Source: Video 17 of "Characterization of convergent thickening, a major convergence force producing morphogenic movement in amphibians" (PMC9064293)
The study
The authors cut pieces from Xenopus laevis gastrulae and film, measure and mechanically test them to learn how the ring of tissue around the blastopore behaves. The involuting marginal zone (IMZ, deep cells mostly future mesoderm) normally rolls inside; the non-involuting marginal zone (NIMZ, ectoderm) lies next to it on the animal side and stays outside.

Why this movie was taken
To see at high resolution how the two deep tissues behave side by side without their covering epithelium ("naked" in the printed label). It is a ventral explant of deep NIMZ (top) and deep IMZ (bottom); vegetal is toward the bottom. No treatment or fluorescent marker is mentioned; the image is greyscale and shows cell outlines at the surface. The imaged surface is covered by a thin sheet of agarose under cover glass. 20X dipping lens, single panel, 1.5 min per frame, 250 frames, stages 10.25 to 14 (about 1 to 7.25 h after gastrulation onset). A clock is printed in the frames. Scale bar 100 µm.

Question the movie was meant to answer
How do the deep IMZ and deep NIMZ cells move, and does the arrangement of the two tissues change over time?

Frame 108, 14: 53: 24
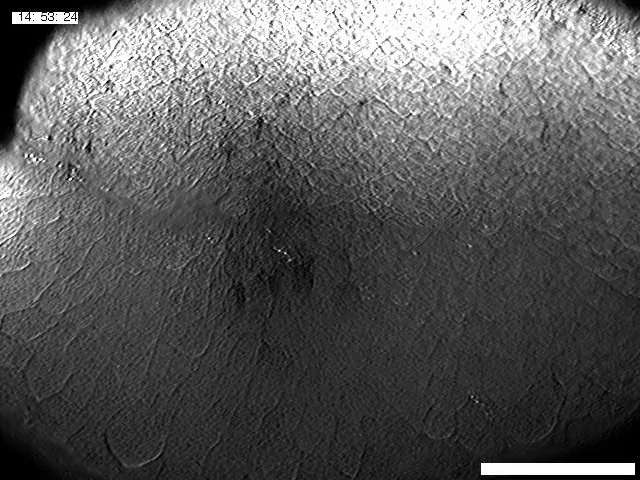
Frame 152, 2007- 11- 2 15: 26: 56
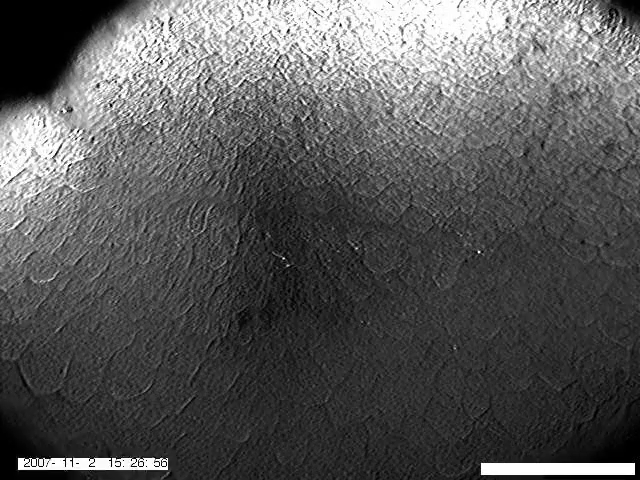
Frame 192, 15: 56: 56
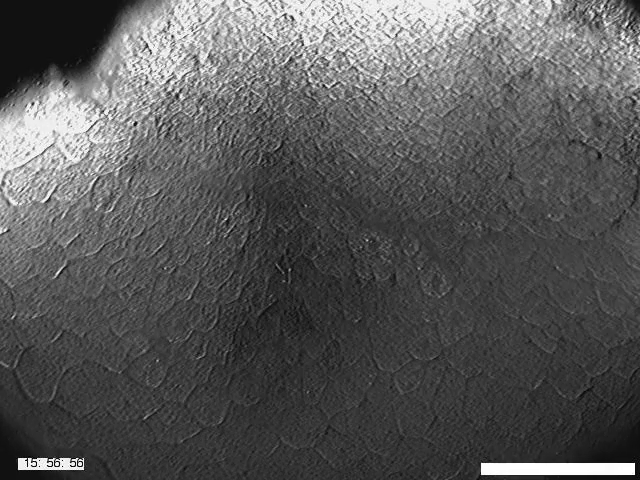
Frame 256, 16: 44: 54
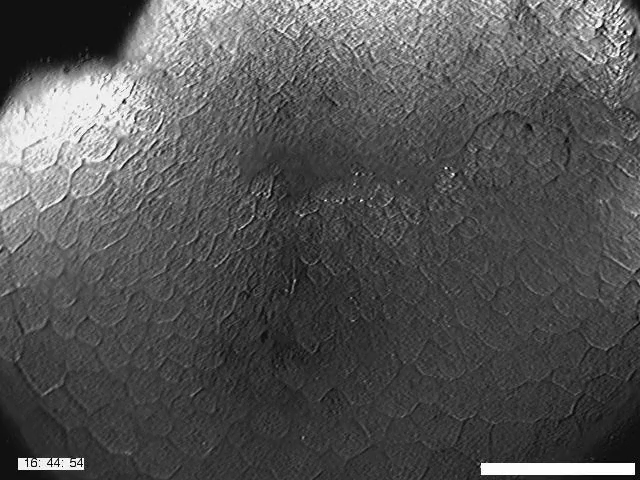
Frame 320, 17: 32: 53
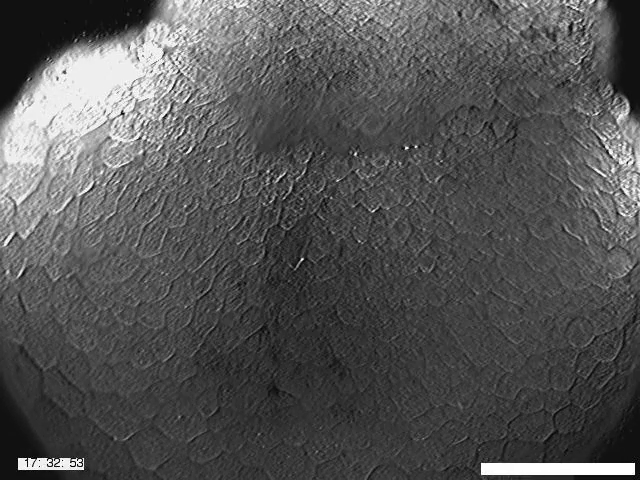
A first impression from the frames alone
A sharply bounded oval island of about 80 µm forms within a continuous deep-cell sheet. Seen: the small-celled sheet here first shows no ring. Scalloped contours appear around frames 128-157, and by frames 185-214 a nearly closed oval with dark gaps at several points encloses many cells whose facets look somewhat broader than those of the adjacent NIMZ. The ring keeps its identity for more than an hour while it moves inward and animally and shrinks. Inference: a smooth closed border within one tissue suggests a local cohort with different adhesion or tension. It could be an IMZ or boundary-fate patch sorting out of NIMZ, or a miniature cleft-like tissue boundary. The background mentions no third population. A mechanical buckle or a deeper mass bulging through is the main alternative, and no equivalent island is clear on the other flank.

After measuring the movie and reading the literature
Oval island is a leftover patch of skin
The sharply outlined oval of cells in this frog-embryo explant is real, but it slides in from the edge of the view rather than arising there from nothing, and the authors' own movie legend already identifies it as a small patch of the covering epithelium that mesoderm later covers.

What cannot be tested comes first: there is no marker and no depth, so the identity of the island's cells rests on the authors' statement and on behaviour, and everything below concerns one island in one explant.

The movie shows deep ectoderm (NIMZ) and deep mesoderm (IMZ) of a ventral Xenopus gastrula stripped of epithelium. The first reader saw a sharp oval on the right flank and proposed a cohort sorting out within one tissue.

The oval exists. From about frame 178 to 299 a dark notched rim encloses a coherent field of cells, about 79 µm wide at frame 206. Over 58 minutes opposite rim points approach from 114 to 86 px, and the interior shrinks to 0.78 of its area, along one axis. It drifts inward and animalward. Broader facets were not confirmed: texture scale equals that of animal NIMZ.

It did not simply form in a sheet that was fully in view. Checked back-tracking places it at x 515-643 at frame 190 (105 of 114 points) and 576-694 at frame 130 (29 of 114), with the picture ending at 640. About half was outside at first. Against my reading, the half in view had a fainter rim before frame 150 than at 180, so it did become more distinct on screen; a display change near frame 152 complicates this comparison.

Its interior is less motile by texture: correlation 0.885 against 0.695-0.787 in five of five other regions, three of them higher in contrast, and likewise over 15 minutes. It moves much like the tissue above and below, but faster than the tissue on its left, where only 14 of 42 tracks passed. By eye, large IMZ cells then replace the ring.

The source paper says this. The Video 17 legend reports a small patch of epithelium, much less motile, appearing on the right about one third of the way through, moving with the NIMZ and eventually covered by IMZ cells. One third is frame 166. Figures 1-supplement 1, 4, 5-supplement 2 and 5-supplement 3 do not show the patch. Neither of two other naked explants has one, at lower magnification, as expected of an incidental remnant.

Its origin stays open: left by dissection (my inference) or newly made by exposed deep cells, as deep-ectoderm aggregates do within hours (PMC6994656). Sorting or a miniature tissue cleft has no positive support here. The island is best read as epithelium already identified by the authors; only the measurements are added.

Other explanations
1) Deep NIMZ cells newly turned epithelial at the bare surface, about 0.08. For: deep-ectoderm aggregates show ZO-1 on single cells and small groups from 2 h and epithelial-like clusters by 5 h (PMC6994656); the rim became more distinct at f150-180. Against: about half the patch, and its origin, lie off-screen at f120-130, so it cannot be tested. 
2) IMZ or boundary-fate cohort sorting out of NIMZ, about 0.04. For: no marker excludes it; facets not distinguishable from animal NIMZ. Against: texture more stable than in all five IMZ or NIMZ regions. 
3) Fold, focus contour or deeper bulge, about 0.06. For: compression is along one axis and the tissue at its left moves less, so mechanical squeezing is real. Against: the rim travels with its cells for over an hour. The sharpness measure does not decide it: 0.083 at f1, about 0.11 at f101-149, then 0.079-0.086 at f161-221 when the ring is clearest, confounded by the display change.

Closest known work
PMC9064293 (source, opened by passages): same patch, same movie, same behaviour, named as epithelium. Left as new: only the numbers (width, shrinkage, texture stability, position track), which do not change the conclusion. PMC6994656 (opened, passages): deep Xenopus ectoderm aggregates regenerate epithelial clusters at the bare surface; differs in being de novo, in aggregates, with markers. PMC5537356 (opened, passages): ectoderm-mesoderm sorting by high interfacial tension; bears only on the sorting reading.

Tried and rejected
My first entry argument used where rim tracks stopped, but the tracker itself cannot go past x about 622, so those stops were not evidence; replaced by forward-backward-checked points. Interior tracks in a check stuck at x about 625 were discarded. Contrast as the cause of texture stability: rejected, 3 of 5 regions have more. Facet size by texture scale: inconclusive. Sharpness as a focus test: inconclusive. Splice artefact: none. Islands in Videos 16 and 21: none seen. IMZ affine fits in a check have residuals of about 10 px and were not used.

